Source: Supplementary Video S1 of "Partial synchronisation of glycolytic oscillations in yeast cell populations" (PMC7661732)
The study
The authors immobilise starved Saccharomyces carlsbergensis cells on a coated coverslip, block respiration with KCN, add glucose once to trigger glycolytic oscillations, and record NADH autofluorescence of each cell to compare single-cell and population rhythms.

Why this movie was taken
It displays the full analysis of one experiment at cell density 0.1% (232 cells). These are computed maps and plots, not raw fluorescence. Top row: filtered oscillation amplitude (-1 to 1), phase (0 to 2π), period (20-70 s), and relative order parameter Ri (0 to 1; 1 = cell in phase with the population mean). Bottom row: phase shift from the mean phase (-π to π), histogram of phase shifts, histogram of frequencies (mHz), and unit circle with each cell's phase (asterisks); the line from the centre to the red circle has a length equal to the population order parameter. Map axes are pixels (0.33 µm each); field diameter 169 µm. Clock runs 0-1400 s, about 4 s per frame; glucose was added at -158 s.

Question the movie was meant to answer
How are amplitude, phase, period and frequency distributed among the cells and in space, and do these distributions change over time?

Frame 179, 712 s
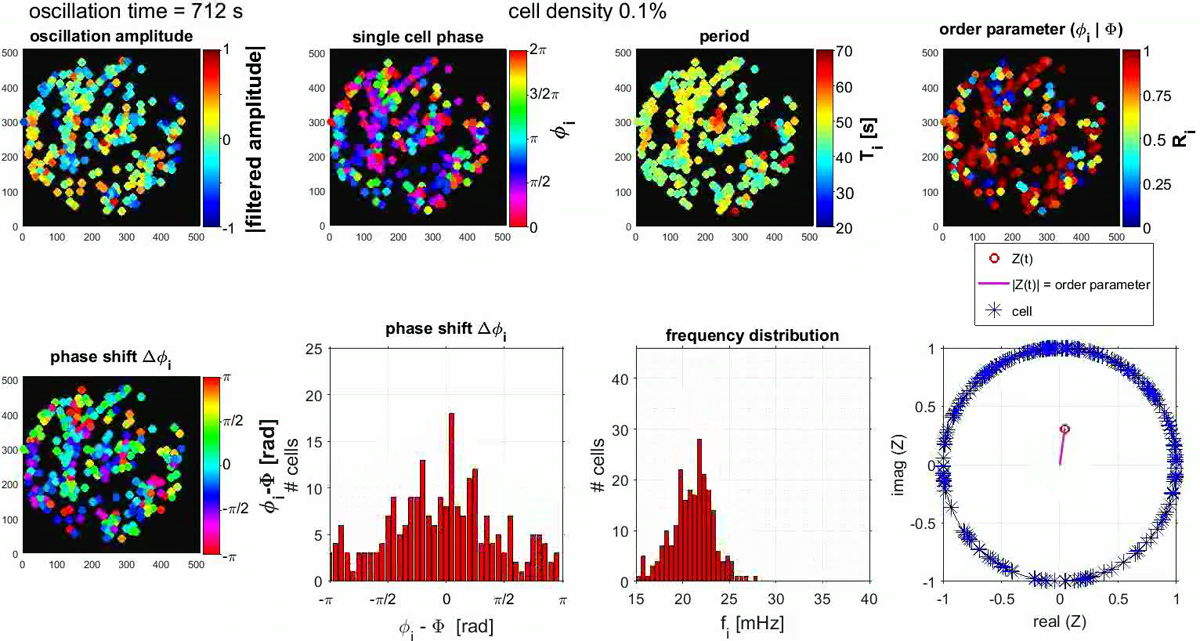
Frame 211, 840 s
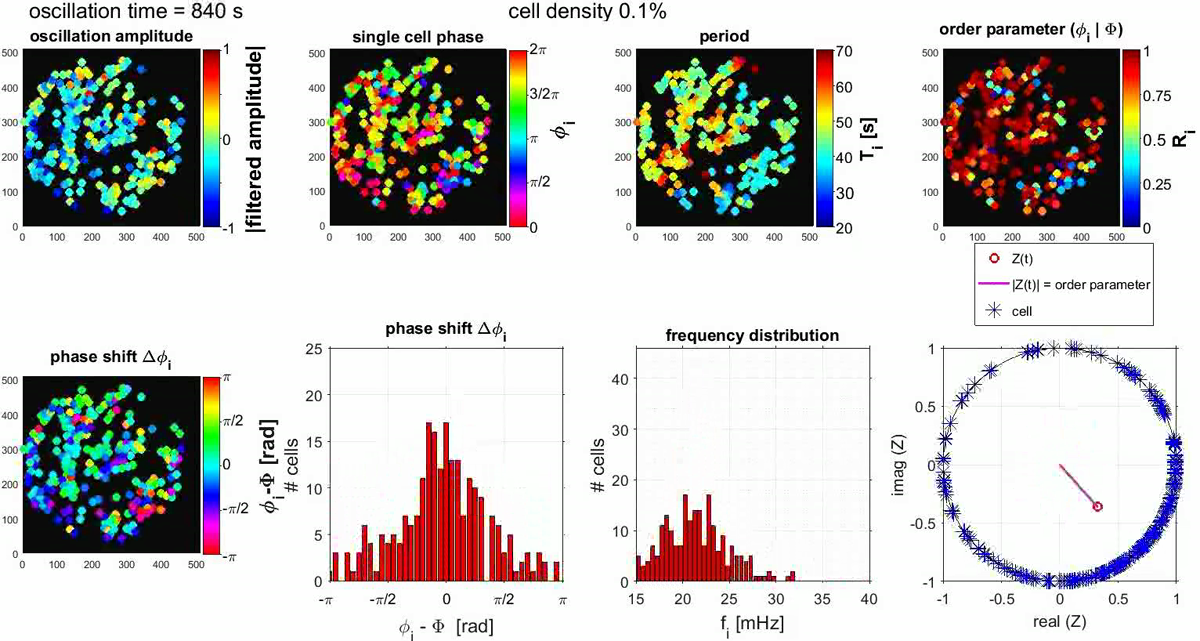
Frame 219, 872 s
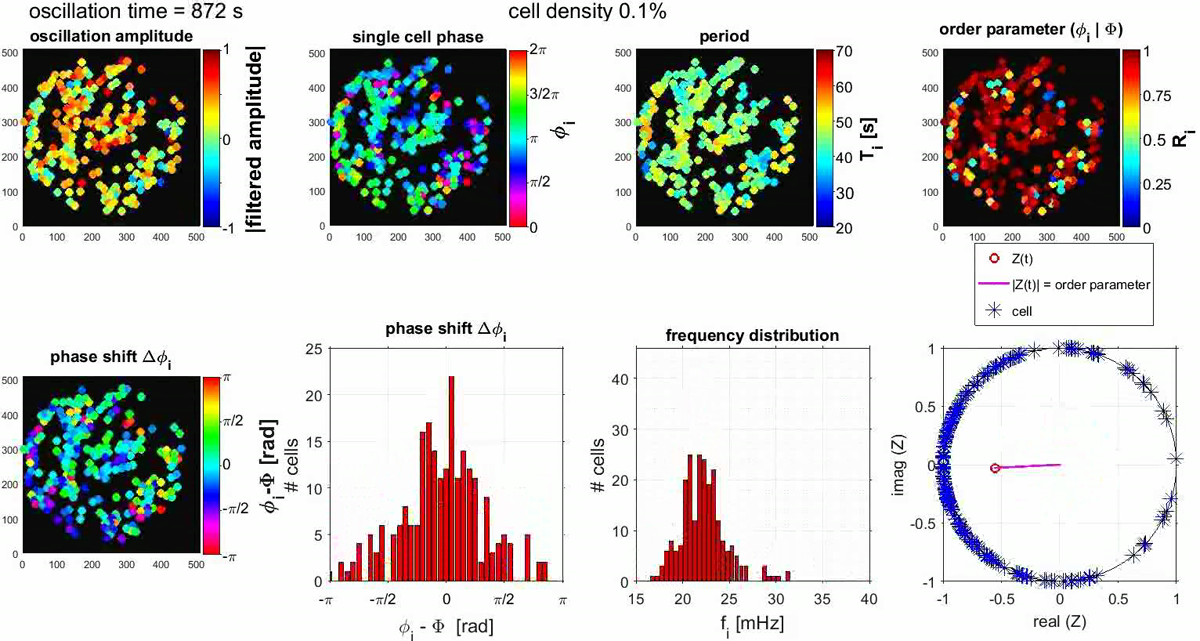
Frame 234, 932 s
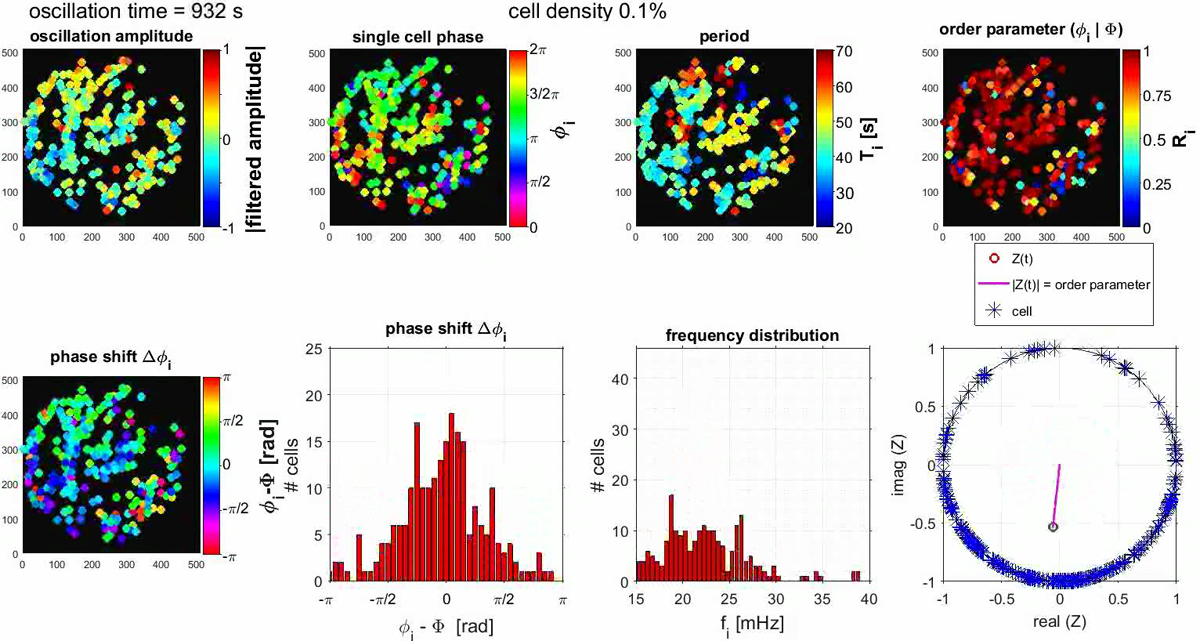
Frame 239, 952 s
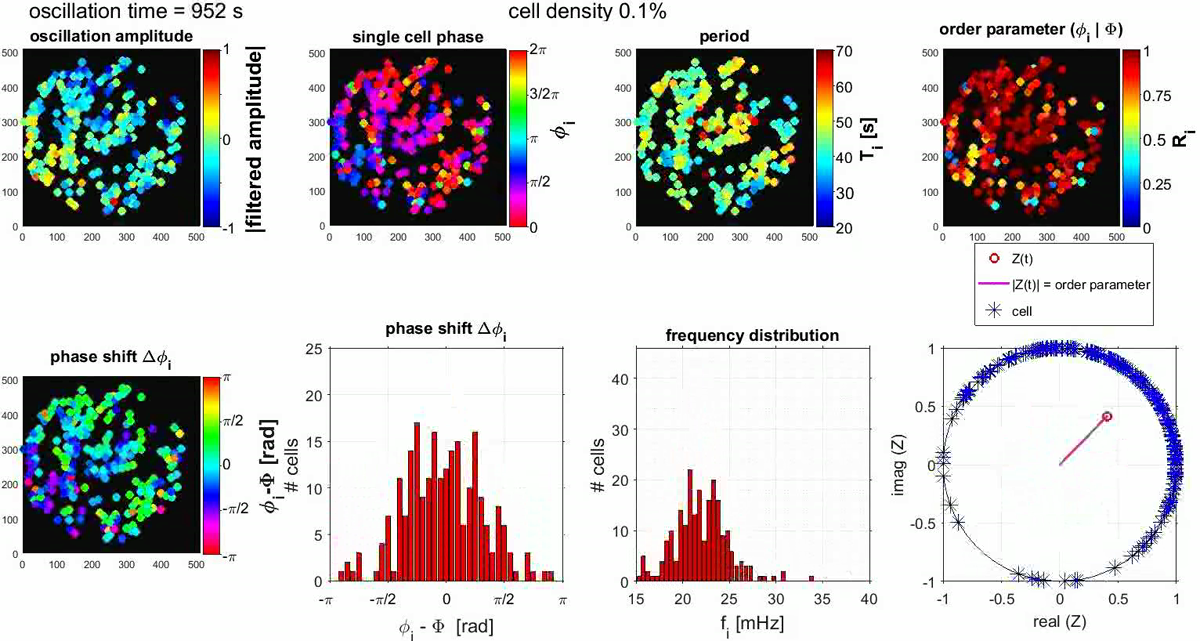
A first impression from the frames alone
Partial synchrony appears late, at low density, and inside a limited window while individual NADH swings shrink. The frames show an order parameter near 0.1 until about 636 s. It then climbs to 0.3 (712 s), 0.48 (840 s) and 0.55-0.59 (about 872-1050 s), and falls afterwards. For 232 independent phases about 0.07 is expected. Filtered NADH swings shrink before, during and after the window, so falling amplitude alone cannot explain both the rise and the fall. Inference: two opposing factors could set the window, with cells becoming easier to entrain or acetaldehyde building up, and later the secreted pulses becoming too small. A decaying common signal added to every cell could imitate this if it faded more slowly than the cells and later disappeared.

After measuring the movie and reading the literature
Brief yeast synchrony as rhythms fade: already published
In a sparse layer of yeast, the cells' metabolic rhythms come partly into step for a few minutes while each rhythm is already weakening, and then lose step again; the authors plotted and described this pattern here and in a 2012 paper at the same cell density.

Starved yeast given one dose of glucose swing their NADH up and down about every 48 s. In this sparse layer they begin out of step. I recovered each cell's trace from the coloured maps; the rebuilt order parameter agrees with the plotted one at r=0.99. It stays near 0.1 until about 630 s, reaches 0.55-0.61 between 860 and 1050 s, rebounds once near 1220 s and ends near 0.1. On the plateau 228 of 240 detected cells have a mean phase within a quarter cycle of the rest, against 140 of 240 before; 216 of 240 are then weaker than earlier. The observation is right, in one field of one experiment.

A uniform background added to every cell could not do this alone. At matched strength it predicts an order parameter of 0.43 and in-phase cells twice as strong as anti-phase cells; the movie shows 0.58 and 1.21. The phase also travels from lower left to upper right, though the margin over permutation is modest. Two measurements do not help the case for locking: the frequency spread does not narrow, and a within-cell locking index is no higher than its surrogate.

Why synchrony ends is not settled. I first thought the rhythms merely sank into noise, because that reproduces the decline. Two further tests went against it: dephasing with shrinking amplitude reproduces the decline about as well, and 60 cells that kept at least 77% of their amplitude lost step as much as 60 that did not. Some true dephasing is therefore likely. This leaves room for the reader's two-factor idea, but neither acetaldehyde build-up nor weakening pulses was measured, and falling amplitude may still contribute to both edges.

The denser experiment (S4, 0.3%, 2 s per frame) also synchronises late while amplitude falls, to 0.82 near 800 s. It has an earlier episode peaking at 0.42 and dipping below 0.2 near 480-520 s while rhythms stay very regular (autocorrelation 0.93), so order can be lost without loss of rhythm. Fig. 2f plots this. Fig. S12 shows no window at the lowest density.

None of the main finding is new. Fig. 1f plots this curve, Fig. S3 the amplitudes, and the text says synchrony began when amplitudes already decayed and oscillations ended because glucose was given once. The group described the same window at 0.1% in 2012. What remains is a set of controls, not a discovery.

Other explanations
1. Uniform common background added to all cells: rejected as the sole cause, about 5%. A spatially varying or minor background is not excluded; no cell-free subtraction is described in the Methods passage read.
2. First reader's two opposing factors (coupling builds, then pulses become too small): compatible with rise, dephasing and fall, but neither factor was measured; about 40%.
3. Loss of signal alone for the fall: for, the match in a check, autocorrelation falling 0.68 to 0.50, and the per-cell loss model predicting as large a fall or larger. Against, a check, the tail keeping some rhythm (0.50 against 0.25-0.30 for matched noise), and observed R exceeding the model at 1060-1120 s (0.45 against 0.33) and 1180-1240 s (0.37 against 0.25). About 20%.
4. Damped cells driven by acetaldehyde rather than mutually locked: amplitude excess of in-phase cells is small in S1 (1.21) and larger in S4; about 25%, may coexist with locking.
5. Chance or filtering for the rise: excluded at 99.9% null 0.175.

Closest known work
PMC3439430 (Weber 2012, opened) is the nearest: same species, lab and 0.1% density. Cells are incoherent for 850 s after glucose, synchronised at 850-1350 s, then dephase, with amplitudes 'already decaying as the episode of phase synchronisation began'. The present 760-1100 s is about 918-1258 s after glucose. Left as new here: only the additive-signal and signal-loss checks, which are controls and not findings.
PMC7661732 (source, opened): same data, window and amplitude remark.
PMC4371117 (Gustavsson 2015, opened, passages): imposed perturbations entrain single cells by phase shifts with amplitude of oscillating cells little changed; no spontaneous late window seen in those passages.
PMC4842998 (abstract only): theory that amplitude dynamics can favour synchrony.

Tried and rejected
Loss of signal as the main cause of the fall: proposed, then withdrawn after the dephasing control and the kept/lost comparison. An earlier grouping favoured it (28 amplitude-keeping cells R 0.54 to 0.43; 116 losing cells 0.62 to 0.32), but groups were re-selected in each window; with fixed membership the difference vanished.
Coherent/incoherent split: the incoherent part falls smoothly through the S1 window, which alone would suit an added signal; also the total shows only a small bump.
Locking index: observed median 0.80 is below the surrogate 0.85, so it gives no support for locking.
Frequency spread does not narrow in the window (1.16 before, 1.44 and 1.53 mHz during), against simple frequency locking.
Pixel-weighted averages were replaced by per-cell values.

